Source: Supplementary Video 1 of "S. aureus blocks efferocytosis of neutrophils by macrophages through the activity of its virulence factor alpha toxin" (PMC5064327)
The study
The authors ask whether alpha toxin (AT), a pore-forming toxin secreted by S. aureus, affects how mouse alveolar macrophages deal with dying neutrophils (uptake of dying cells is called efferocytosis). They use cultured cells and infected mice.

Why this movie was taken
It is the control of a pair. The cells are with AT H35L, a mutant toxoid that cannot form pores; the companion movie uses active AT. The video legend gives 0.1 mg/mL, the main text 0.1 µg/mL. Macrophages are grey (unlabelled); the neutrophil is green, from GFP-expressing mice. In the matching assay, macrophages come from lung lavage, and neutrophils come from bone marrow, are treated with staurosporine to induce apoptosis, and are added at 20 per macrophage; the video's own preparation is not described separately. Single panel, apparently green fluorescence over a transmitted-light image. Scale bar 25 µm. No clock is printed, and frame interval and duration are not stated.

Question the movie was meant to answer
How do the macrophages and the green neutrophil behave towards each other over time with the inactive toxoid present?

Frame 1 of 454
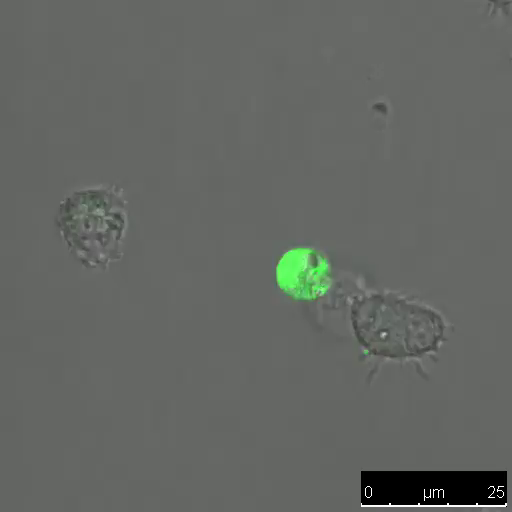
Alveolar macrophages clear dying neutrophils before they burst and spill their proteases into the airspace. From other work, an apoptotic neutrophil exposes phosphatidylserine, the macrophage binds it directly or through bridging proteins, and Rac-driven actin then pushes membrane around the corpse to seal it in a phagosome. Active alpha toxin docks on ADAM10 and assembles into heptameric pores; H35L cannot form working pores, so this control should show how the macrophages handle the neutrophil without pore damage.

At the start, the neutrophil is still outside the macrophage. It is rounded and about 9.5 µm across, and it retains strong GFP, suggesting that its membrane still holds cytosolic protein. The GFP-poor pocket in it could be a vacuole or part of the nucleus. Roundness fits apoptosis, but nothing here tests that directly.

The nearer macrophage, about 16 µm long, bristles with filopodia or retraction fibres. Between it and the neutrophil lies a faint, rounded, GFP-free body about 12 µm wide with lumps inside. Its even, curved outline fits the ghost of a cell that lysed earlier better than a spread lamella, though a large membrane bleb is possible. Small ruffles at the macrophage's front overlap it, so the neutrophil may touch the ghost rather than the macrophage. No cup is visible. A GFP speck at the macrophage's edge may be a neutrophil fragment. The second macrophage lies over 30 µm away, too far to touch this neutrophil.

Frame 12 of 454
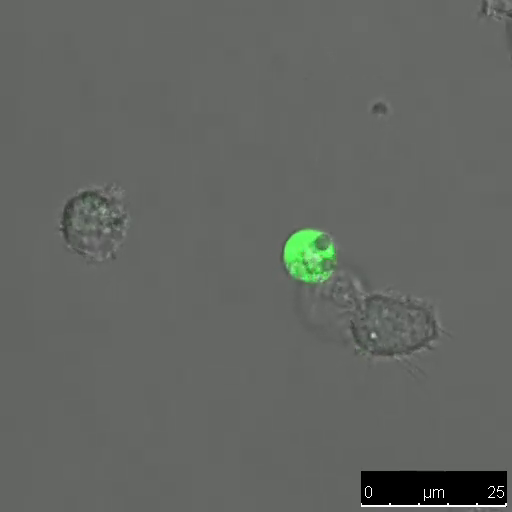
The macrophage has not begun to enclose the neutrophil, which shifts about 3 µm along the rim of the faint ghost between them, in steps with small reversals. The ghost itself moves by less than 2 µm and the second macrophage stays in place, so this is not stage drift. The neutrophil remains round with no pseudopod of its own, so it is probably being moved passively: it may be stuck to the ghost, nudged by the macrophage's ruffles or pushed by fluid. The macrophage's ruffles stay at the ghost's near side, as expected if actin polymerisation there is still probing for grip. The macrophage's far end pulls in by about 1 µm, leaving thin retraction fibres, so the cell is probably polarising toward its targets.

The neutrophil's GFP stays strong, giving no sign of lysis. Its GFP-poor pocket now looks round, about 3 µm wide, which fits a vacuole or a condensed apoptotic nucleus, and its mottled region has shifted, suggesting the cell rolled or tilted. The GFP speck on the macrophage has faded, perhaps by leaving focus; uptake is not shown.

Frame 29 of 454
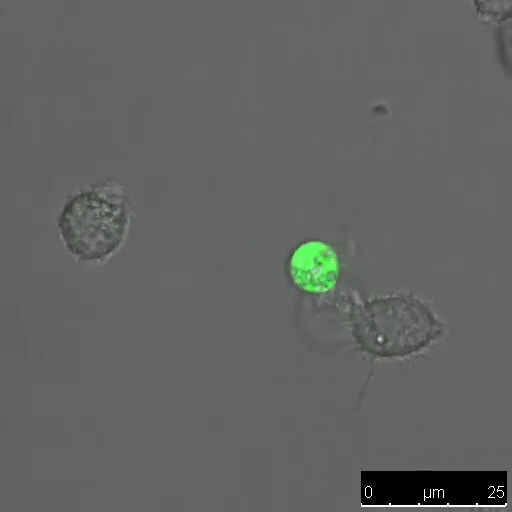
The neutrophil swings to and fro beside the macrophage and then creeps about 1 µm closer, but it is still not engulfed. It first swings about 2.5 µm around the front without coming nearer and takes back more than half of that within a few frames. The approach comes afterwards, as a slow creep. Quick, reversible swings suit fluid pushing a loosely held cell; the slow approach could be settling or pulling by actomyosin. The faint ghost between the two cells keeps its curved rim and shifts a little around the front as well, so adhesion may run from macrophage to ghost to neutrophil. No arms wrap the neutrophil.

The macrophage's rear tapers to a point, continuing its polarisation. Its earlier side fibres fade while another lengthens to about 7 µm from an edge that barely retracts, so this one is more likely a filopodium than a retraction fibre.

The neutrophil keeps its GFP, so gross lysis remains unlikely. A small GFP-bearing tag shows briefly at its edge, possibly a bleb. Two round GFP-poor pockets become clear before blurring again; they could be vacuoles or condensed nuclear lobes. Their coming and going, with slight changes in apparent diameter, suggests bobbing or rolling through focus rather than shrinkage.

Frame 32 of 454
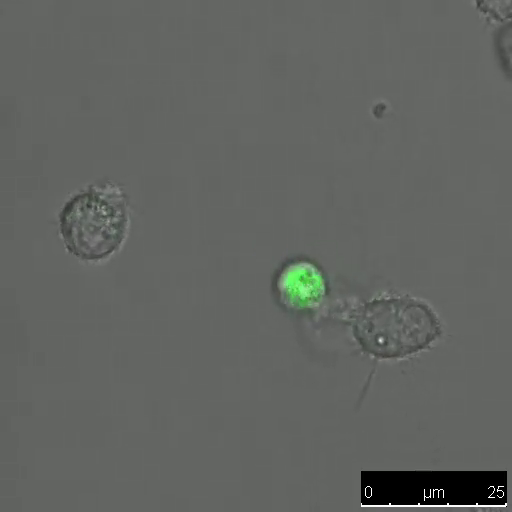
The macrophage still has the neutrophil near its front, but the neutrophil now swings around that front instead of coming closer. After its slow creep it moves about 3.5 to 4 µm in steady steps, while its distance from the macrophage body changes little and the body stays put. The faint ghost between them pivots the same way by about 2 µm. The neutrophil and ghost therefore probably move as a linked pair on a flexible attachment, although fluid could push two loosely held bodies together. No cup forms.

A round outline about 6 µm wide, probably the nucleus, becomes clear in the macrophage's rear half; a large vacuole is possible. A nucleus behind the protruding front would fit its polarity.

The neutrophil's GFP area shrinks inside a still-round outline, but the second macrophage's interior also changes, so a focus shift explains this better than shrinkage or lysis. Focus may likewise account for some of the bobbing I suggested earlier.

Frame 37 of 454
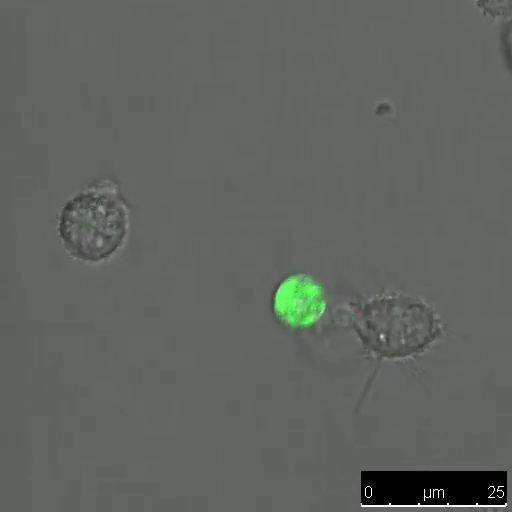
The macrophage keeps the neutrophil within reach, and the neutrophil swings a further 3 µm around its front, with one small step back. The distance between their centres stays near 17 to 18 µm, so the macrophage is neither reeling it in nor losing it. The faint ghost shifts the same way by about 1.5 µm and stays about 8 µm from the neutrophil's centre, again as if the two were joined. A compact lobe between the cells could be a macrophage ruffle gathering at the contact or a lump inside the ghost; no arms wrap the neutrophil.

GFP again fills the neutrophil's round outline, with small GFP-poor patches. This supports the focus explanation for its earlier apparent shrinkage and argues against lysis. The macrophage's nuclear outline softens while fine fibres near its base sharpen, also fitting a focus change.

Faint GFP-channel specks dot the macrophage's front, but the distant macrophage has them too. They are probably autofluorescence, common in alveolar macrophages, or earlier-eaten material; they do not show uptake of this neutrophil.

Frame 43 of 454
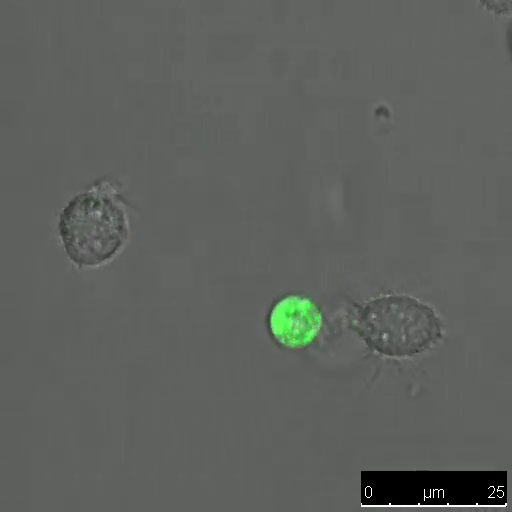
The macrophage still has the neutrophil at its front without enclosing it, and the neutrophil's swing now pauses and then restarts. The neutrophil barely moves at first, then covers most of its 3.5 µm near the end, while the distance between cell centres stays near 18 µm. That constant radius again suggests a flexible attachment, probably through the ghost that lies between them and moves about 1 µm the same way. During the late swing, an out-of-focus particle drifts past in the same direction but faster, so a current pushing the pair now looks at least as likely as pulling by the macrophage.

The compact lobe loosens into thin ruffles, so it was probably not a cup starting to form. The macrophage's long filopodium fades and looks shorter, through retraction or loss of focus.

The distant macrophage becomes more angular and puts out a small spike opposite its ruffle, not toward the neutrophil, suggesting undirected probing. The neutrophil keeps its GFP and round shape, with no sign of lysis.

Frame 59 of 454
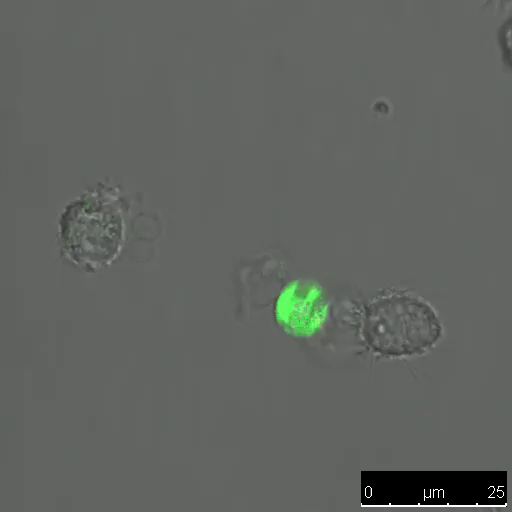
The neutrophil rolls at the macrophage's front without being enclosed. It wobbles in place at first, then moves about 2.5 µm back around the front, while the distance between cell centres stays near 17 to 18 µm. The faint ghost held between them turns back the same way by about 2 µm. A second faint, membrane-like body, possibly another lysed cell, floats free and drifts about 11 µm past in a different direction. A shared current therefore explains this late movement less well than I suggested, though local flow or pulling by the macrophage remains possible.

A pocket lacking GFP, about 2.5 µm wide, comes into view and then appears as an open notch. Rolling plus a focus change could do this to a vacuole or condensed nuclear lobe; GFP stays strong, arguing against gross lysis.

The macrophage looks slightly shorter and rounder, and short spikes bristle toward the ghost, consistent with continued actin-driven probing. No cup is visible.

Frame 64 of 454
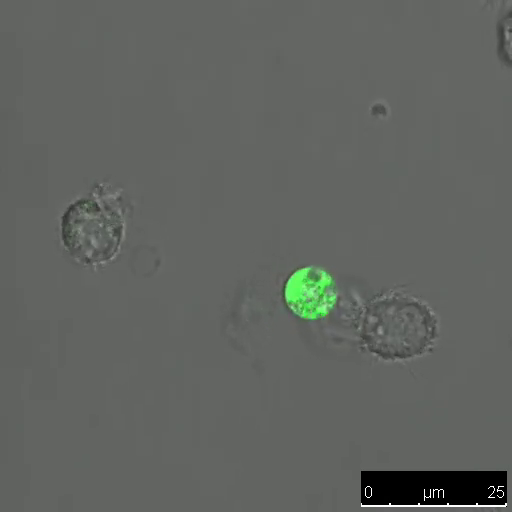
The neutrophil makes a quick shift of about 1.5 µm, pauses, then creeps on for a total near 3 µm, and the ghost beside it pivots the same way by about 2.5 µm. The two therefore still behave as a linked pair at the macrophage's front. The centres of neutrophil and macrophage end about 1 µm closer. Part of the approach comes from the macrophage itself, whose rear pulls in about 1 µm as it rounds up, probably by cortical actomyosin contraction.

The free ghost beyond the neutrophil and another near the distant macrophage both drift the opposite way. That further weakens a shared current and favours pulling by the macrophage, though flow may differ with depth. The macrophage's front shows a finger toward the neutrophil, and streaks cross the held ghost, as if the contact were being remodelled. No cup forms.

The neutrophil's notch now appears as a round pocket ringed by GFP, so it was probably an internal vacuole or nuclear lobe rather than a breach. GFP stays strong within a smooth, round outline.

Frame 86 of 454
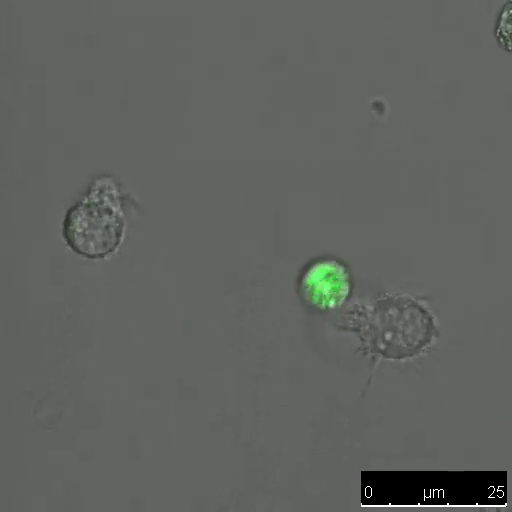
The neutrophil comes closer to the macrophage without being enclosed. It first slides about 3 µm around the front, at nearly constant reach, then reverses. Within about six frames it swings back some 5.5 µm and ends with its centre about 14 µm from the macrophage's, roughly 2 µm nearer. The macrophage body hardly moves, so shortening of the contact, perhaps by actin retrograde flow and myosin pulling, is plausible. The free ghost drifts in the direction of the early slide and keeps going that way as the neutrophil reverses, so fluid may have helped the slide but a shared current does not explain the return. The ghost held at the macrophage's front moves much less than the neutrophil, so the neutrophil now swings over or around it.

The macrophage's front condenses into a short, spiky lobe beside the neutrophil, with no cup. The neutrophil's thicker dark rim and smaller, mottled GFP area suggest that it lies at another focal depth, rather than lysing. A basal fibre sharpens too, so focus probably shifted.

The distant macrophage becomes pear-shaped as its ruffle gathers into a lobe pointing away from this neutrophil, consistent with independent polarisation.

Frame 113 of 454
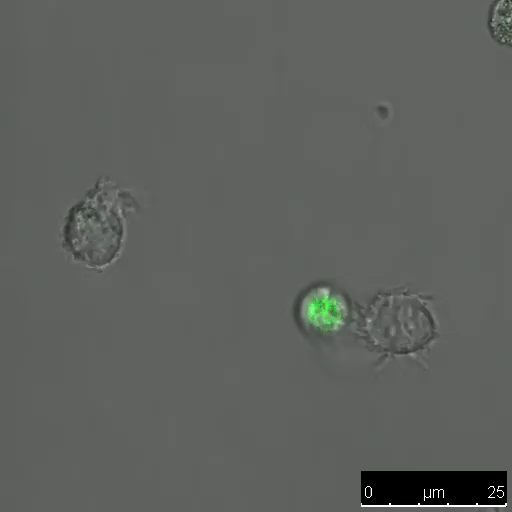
The macrophage keeps the neutrophil on a flexible but shorter attachment, without enclosing it. The neutrophil swings about 5 µm around the front, reverses by about 4 µm within three frames, then swings forward again by about 3.5 µm while the macrophage body hardly moves. Its centre stays 13 to 14.5 µm from the macrophage's and ends about 1 µm nearer, so the previous approach has held. The macrophage's protruding lobe compacts into short spikes that narrow the gap. Such large, quick reversals suit a loosely held cell pushed by local flow more than steady actomyosin pulling, although the attachment could still be tightening. The faint ghost remains at the macrophage's front, on the side away from the neutrophil's reversal.

The neutrophil's GFP shrinks to a dim centre, almost vanishes for several frames, then partly recovers, within a round outline. Lysis would not reverse like this. The macrophage's basal fibres are sharpest while GFP is weakest, so the optical plane probably dropped toward the base and missed a neutrophil held higher up. Refractile lumps at its GFP-poor edge could be vacuoles or nuclear lobes.

A second long fibre appears at the macrophage's base, then both look shorter as focus shifts, so retraction is uncertain. The distant macrophage's ruffle fans sideways, still without a target.

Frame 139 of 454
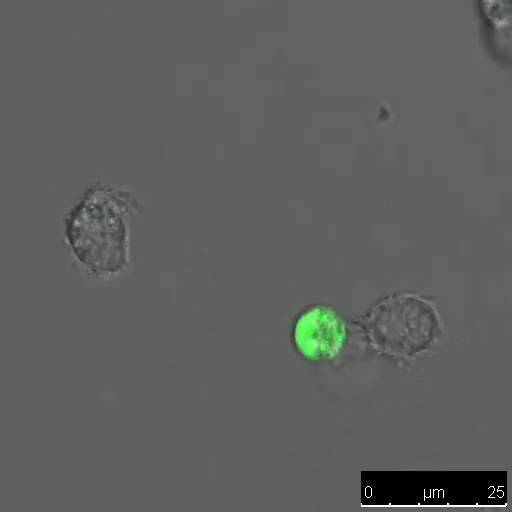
The macrophage still holds the neutrophil without enclosing it, and some of the earlier approach is now lost. The neutrophil swings to and fro by up to 3.5 µm, then in one fast step of two frames moves over 3 µm around the macrophage's front. The macrophage body hardly moves, and their centres end about 14.5 µm apart, roughly 1 µm farther than before. The spiky lobe tapers into a thin strand toward the neutrophil, as a tether under tension would. The round ghost, about 11 µm wide, shows clearly at the contact and has shifted some 4 µm the same way, so the two bodies probably move together, whether pushed by fluid or pulled.

The neutrophil's GFP almost disappears for a few frames, returns, then fills most of its round outline, with a small notch. Bobbing or rolling through focus explains this better than lysis, since leaked GFP would not return.

The macrophage rounds up and its side spikes become sparse, though focus may contribute. The oval in its rear half, probably the nucleus, sharpens. The distant macrophage keeps its ruffle and lengthens slightly, without a target.

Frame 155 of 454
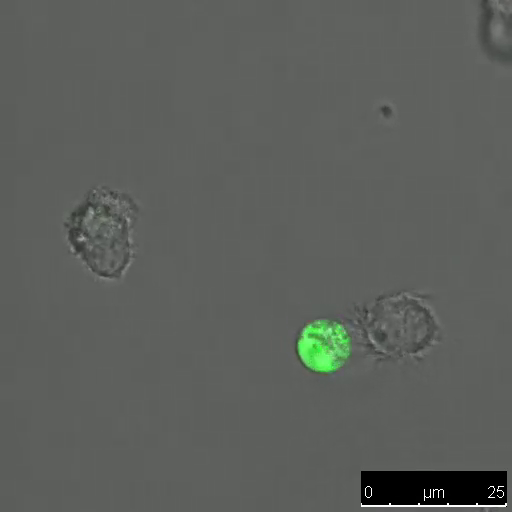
The macrophage rebuilds its front from a single strand into a tuft of short spikes, but still does not enclose the neutrophil. The spikes spread along several micrometres of edge, consistent with renewed actin-driven probing, though sharper focus may exaggerate them.

The neutrophil stays nearly still at first, then makes one quick step of about 2 µm around the front. Their centres end roughly 13 to 13.5 µm apart, regaining the distance lost earlier. This time the spikes do not clearly follow it, and no distinct strand bridges the gap. The faint ghost stays at the flank beside them, now partly behind the neutrophil, so a link through it could persist even though direct attachment is less certain here.

The neutrophil's mottled, GFP-poor side faces the macrophage until the step, then turns partly away, which supports rolling. GFP remains strong, with no sign of lysis.

A small dark spot appears behind the macrophage's front and persists; it may be a vacuole or a focus effect, and it carries no clear GFP. The distant macrophage broadens its ruffle late and narrows its body, still with no target.

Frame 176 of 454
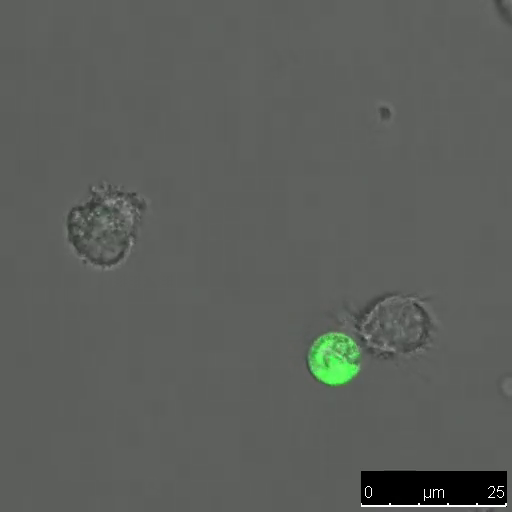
The neutrophil swings in against the macrophage's flank, the closest approach so far, but the macrophage still does not enclose it. The neutrophil first edges on, then drifts back by about 3 µm over some ten frames. It next swings about 3 µm in three frames and creeps a further 2 µm inward. Their centres end about 12 µm apart, over 1 µm nearer than before, with little gap left between their edges.

The macrophage's front flattens, then draws into a spiky point before the swing. The neutrophil slides past this point, leaving several spikes aimed beyond it. The faint ghost fades from the side the neutrophil now occupies, while a haze appears on the other side of the spikes, so the two bodies may have changed places; it could also be hidden behind the neutrophil. Pulling by a fine link is possible, but the spikes do not clearly drag the neutrophil, so local flow or settling remains an alternative. No cup forms.

The neutrophil's GFP stays strong; its mottled side turns and a notch now faces the macrophage, probably a rolled vacuole or nuclear lobe rather than a bite. The macrophage's dark spot quickly fades, so it was probably a focus effect.

The distant macrophage draws in its tail by about 2 µm behind its ruffle, probably by rear actomyosin contraction.

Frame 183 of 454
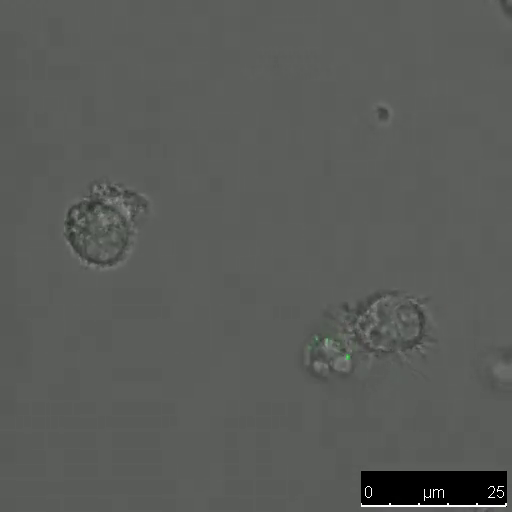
The neutrophil has probably just lysed outside the macrophage, before any engulfment. It holds strong, mottled GFP while resting against the macrophage's spikes. Within about two frames its signal then turns dim and even, filling the formerly GFP-poor areas, and almost vanishes. That sequence fits membrane rupture, with soluble GFP spreading through the corpse and washing out. The macrophage beside it stays sharp, so focus loss, which I favoured for earlier dips, is less likely here, although a return of GFP would overturn this reading.

A pale remnant stays in place, with rounded bodies about 2 to 3 µm wide, probably nuclear lobes or vacuoles, and a few bright specks that may be GFP trapped in membrane or vesicles. Because H35L cannot form working pores, secondary necrosis of an uncleared apoptotic cell is the likeliest cause; light damage is possible.

The macrophage keeps its spikes on the remnant's near edge, about 12 µm between centres, and its own outline shows no sign of lysis. Its nucleus and basal fibres sharpened before the GFP fell, suggesting a small, separate focus shift.

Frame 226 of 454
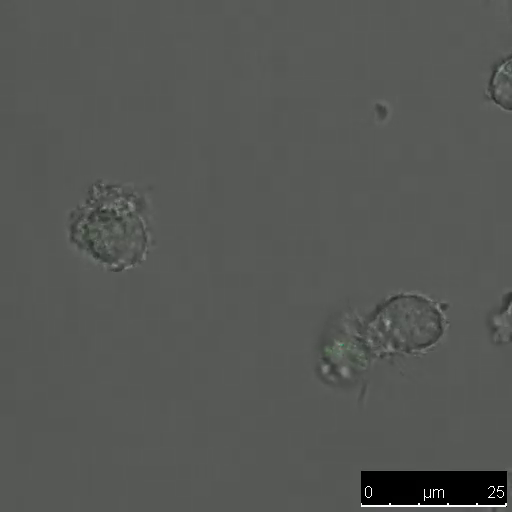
The macrophage now tows the neutrophil's remains, the strongest evidence so far that the two are physically attached. The corpse first swings about 2.5 µm around the contact and back. Later the macrophage's body shifts about 2.5 to 3 µm away from it and the remnant follows by a similar amount, leaving their centres about 12 to 12.5 µm apart, while a nearby particle stays put. A streaked, spiky neck links them, but no cup forms.

The macrophage's body becomes a smooth oval with a small rear knob, probably through cortical contraction, although a higher focal plane could also hide its side spikes. Its move away from the corpse means the side I called its leading edge may now be a trailing attachment.

The neutrophil's GFP falls to almost nothing, and only faint specks return, never the even cytosolic signal. That supports lysis. The specks could be trapped GFP or autofluorescence, since the distant macrophage has them too.

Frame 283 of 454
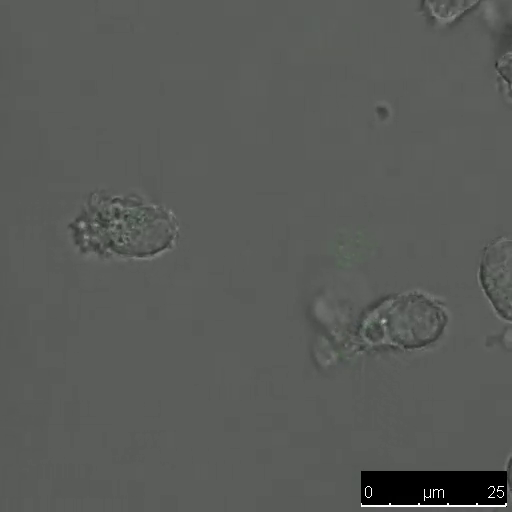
The macrophage may have begun taking in part of the corpse. From early in this interval a dark patch marks its tapered front, and later this becomes a round, rimmed compartment about 3 µm wide close to the spiky neck that grips the remnant. A phagosome holding a fragment would fit, meaning piecemeal uptake after lysis. A fluid-filled macropinosome or a focus change is also possible: no fragment is seen entering, and GFP there is faint at most.

The neutrophil's remnant regains a small GFP patch near the neck, turns granular with many GFP specks, then dims. This is probably GFP trapped in membrane or granular debris; even cytosolic GFP does not return, so lysis still holds. Beside it, on the other side of the spikes, a faint disc with a pale lobe comes into view. Its size and smooth outline match the ghost held at the macrophage's front before the lysis, so it is probably that older body, not part of this corpse breaking away. The macrophage's body shifts by only about 1 µm, so the towing has stopped.

Early on, a neighbouring cell without clear GFP stretches a process to the macrophage's rear knob and then withdraws it, a brief cell-cell contact. A blurred GFP-bearing body, probably another neutrophil at a different depth, travels about 27 µm toward the pair, by drift or crawling. The distant macrophage elongates by about 3 µm, its ruffles gathered at the end facing away from the pair.

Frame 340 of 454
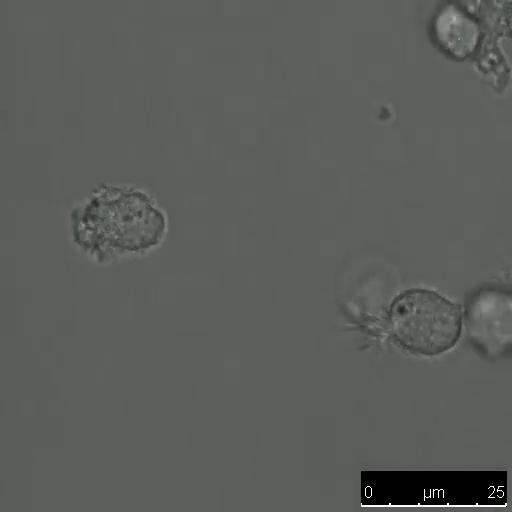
The macrophage rounds up and detaches further while still holding a ghost, but the neutrophil's own corpse drops out of view. Its body shifts about 3 µm away from the contact, its taper collapsing into a near-circle about 12 µm across, probably by cortical contraction. The body still beside it is a faint ring about 12 µm wide around a pale lobe, probably the older ghost. It swings out from the flank early, then follows the macrophage by about 2 µm while a nearby particle stays put, which supports attachment. The lobed remnant that carried GFP specks stays beyond the spikes at first, pales, and is lost by about two thirds of the way through. Loss of focus, detachment, dispersal or piecemeal uptake could each explain this. A fan of fine fibres stays at the contact, more like a retracting tail than a phagocytic front, and no cup forms.

The rimmed compartment seems to give way to a dark spot under 2 µm wide. A shrinking phagosome or macropinosome would fit, but focus changes blur its identity, so piecemeal uptake remains unproven. GFP lingers at the neck, then disappears, through uptake, loss or defocus.

The blurred GFP-bearing body passes the pair without capture, so drift or crawling beneath or above them is likely. A rounded cell without clear GFP arrives at the macrophage's opposite side. The distant macrophage shortens and its ruffles spread around its edge, then lengthens slightly, suggesting weaker polarity.

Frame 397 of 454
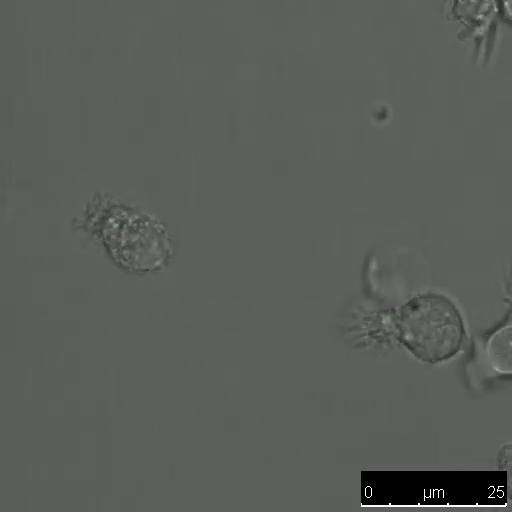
The macrophage keeps the older ghost at its side, and the ghost now swings away from the spiky neck and onto the flank. Most of its roughly 5 µm path comes late, at 10 to 12 µm between centres, so a flexible attachment near the neck still fits, pushed by fluid or pulled by membrane. No cup forms around it, and the lobed remnant of the GFP-bearing neutrophil does not reappear.

A GFP-bearing speck lights up at the neck late in this interval, separate from the ghost. It could be a fragment retained or taken in by the macrophage, or autofluorescence coming into focus; it is not traceable to the corpse. The dark spot persists without clear GFP, so it was not simply shrinking away. The probable nucleus sharpens in the rear.

The distant macrophage shifts its body about 3 µm and gathers spikes at one end, with no corpse there. That weakens my link between such a tuft and corpse contact; retraction or detachment could produce both.

The neighbour without clear GFP backs off, comes close again with changing shapes, and finally extends a thin sheet close to the macrophage, probably by active crawling.

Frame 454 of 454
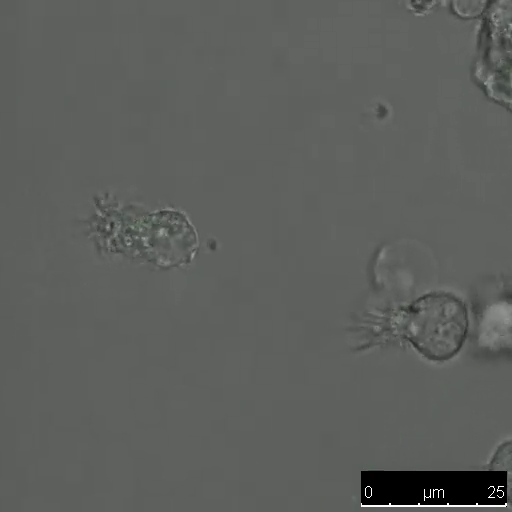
The macrophage ends the movie still attached to the older ghost but not engulfing it. Its body moves about 1 µm away from the spiky tuft and the ghost follows by about as much, while a nearby particle stays put. The fibre tips hardly move, so these are probably retraction fibres on a trailing, contracting rear. The GFP speck at the neck flickers and fades, leaving uptake unproven.

The distant macrophage rounds up, then extends 4 to 5 µm away from its tuft. Its tuft therefore also looks like a tail, and I was probably wrong to call that ruffled end its front.

Another GFP-bearing body passes without capture, covering about 26 µm in some 17 frames. It pauses twice and changes between round, elongated and tailed outlines, which suggests a crawling neutrophil more than a drifting corpse. The GFP-negative neighbour withdraws its sheet but returns to the macrophage's side more than once, so its contacts are brief and repeated.

Under toxoid, this macrophage held a neutrophil that probably lysed outside and then lost sight of its remains, while itself staying intact and keeping an older ghost. Contact alone did not visibly complete efferocytosis here; one pair cannot show how typical that is.

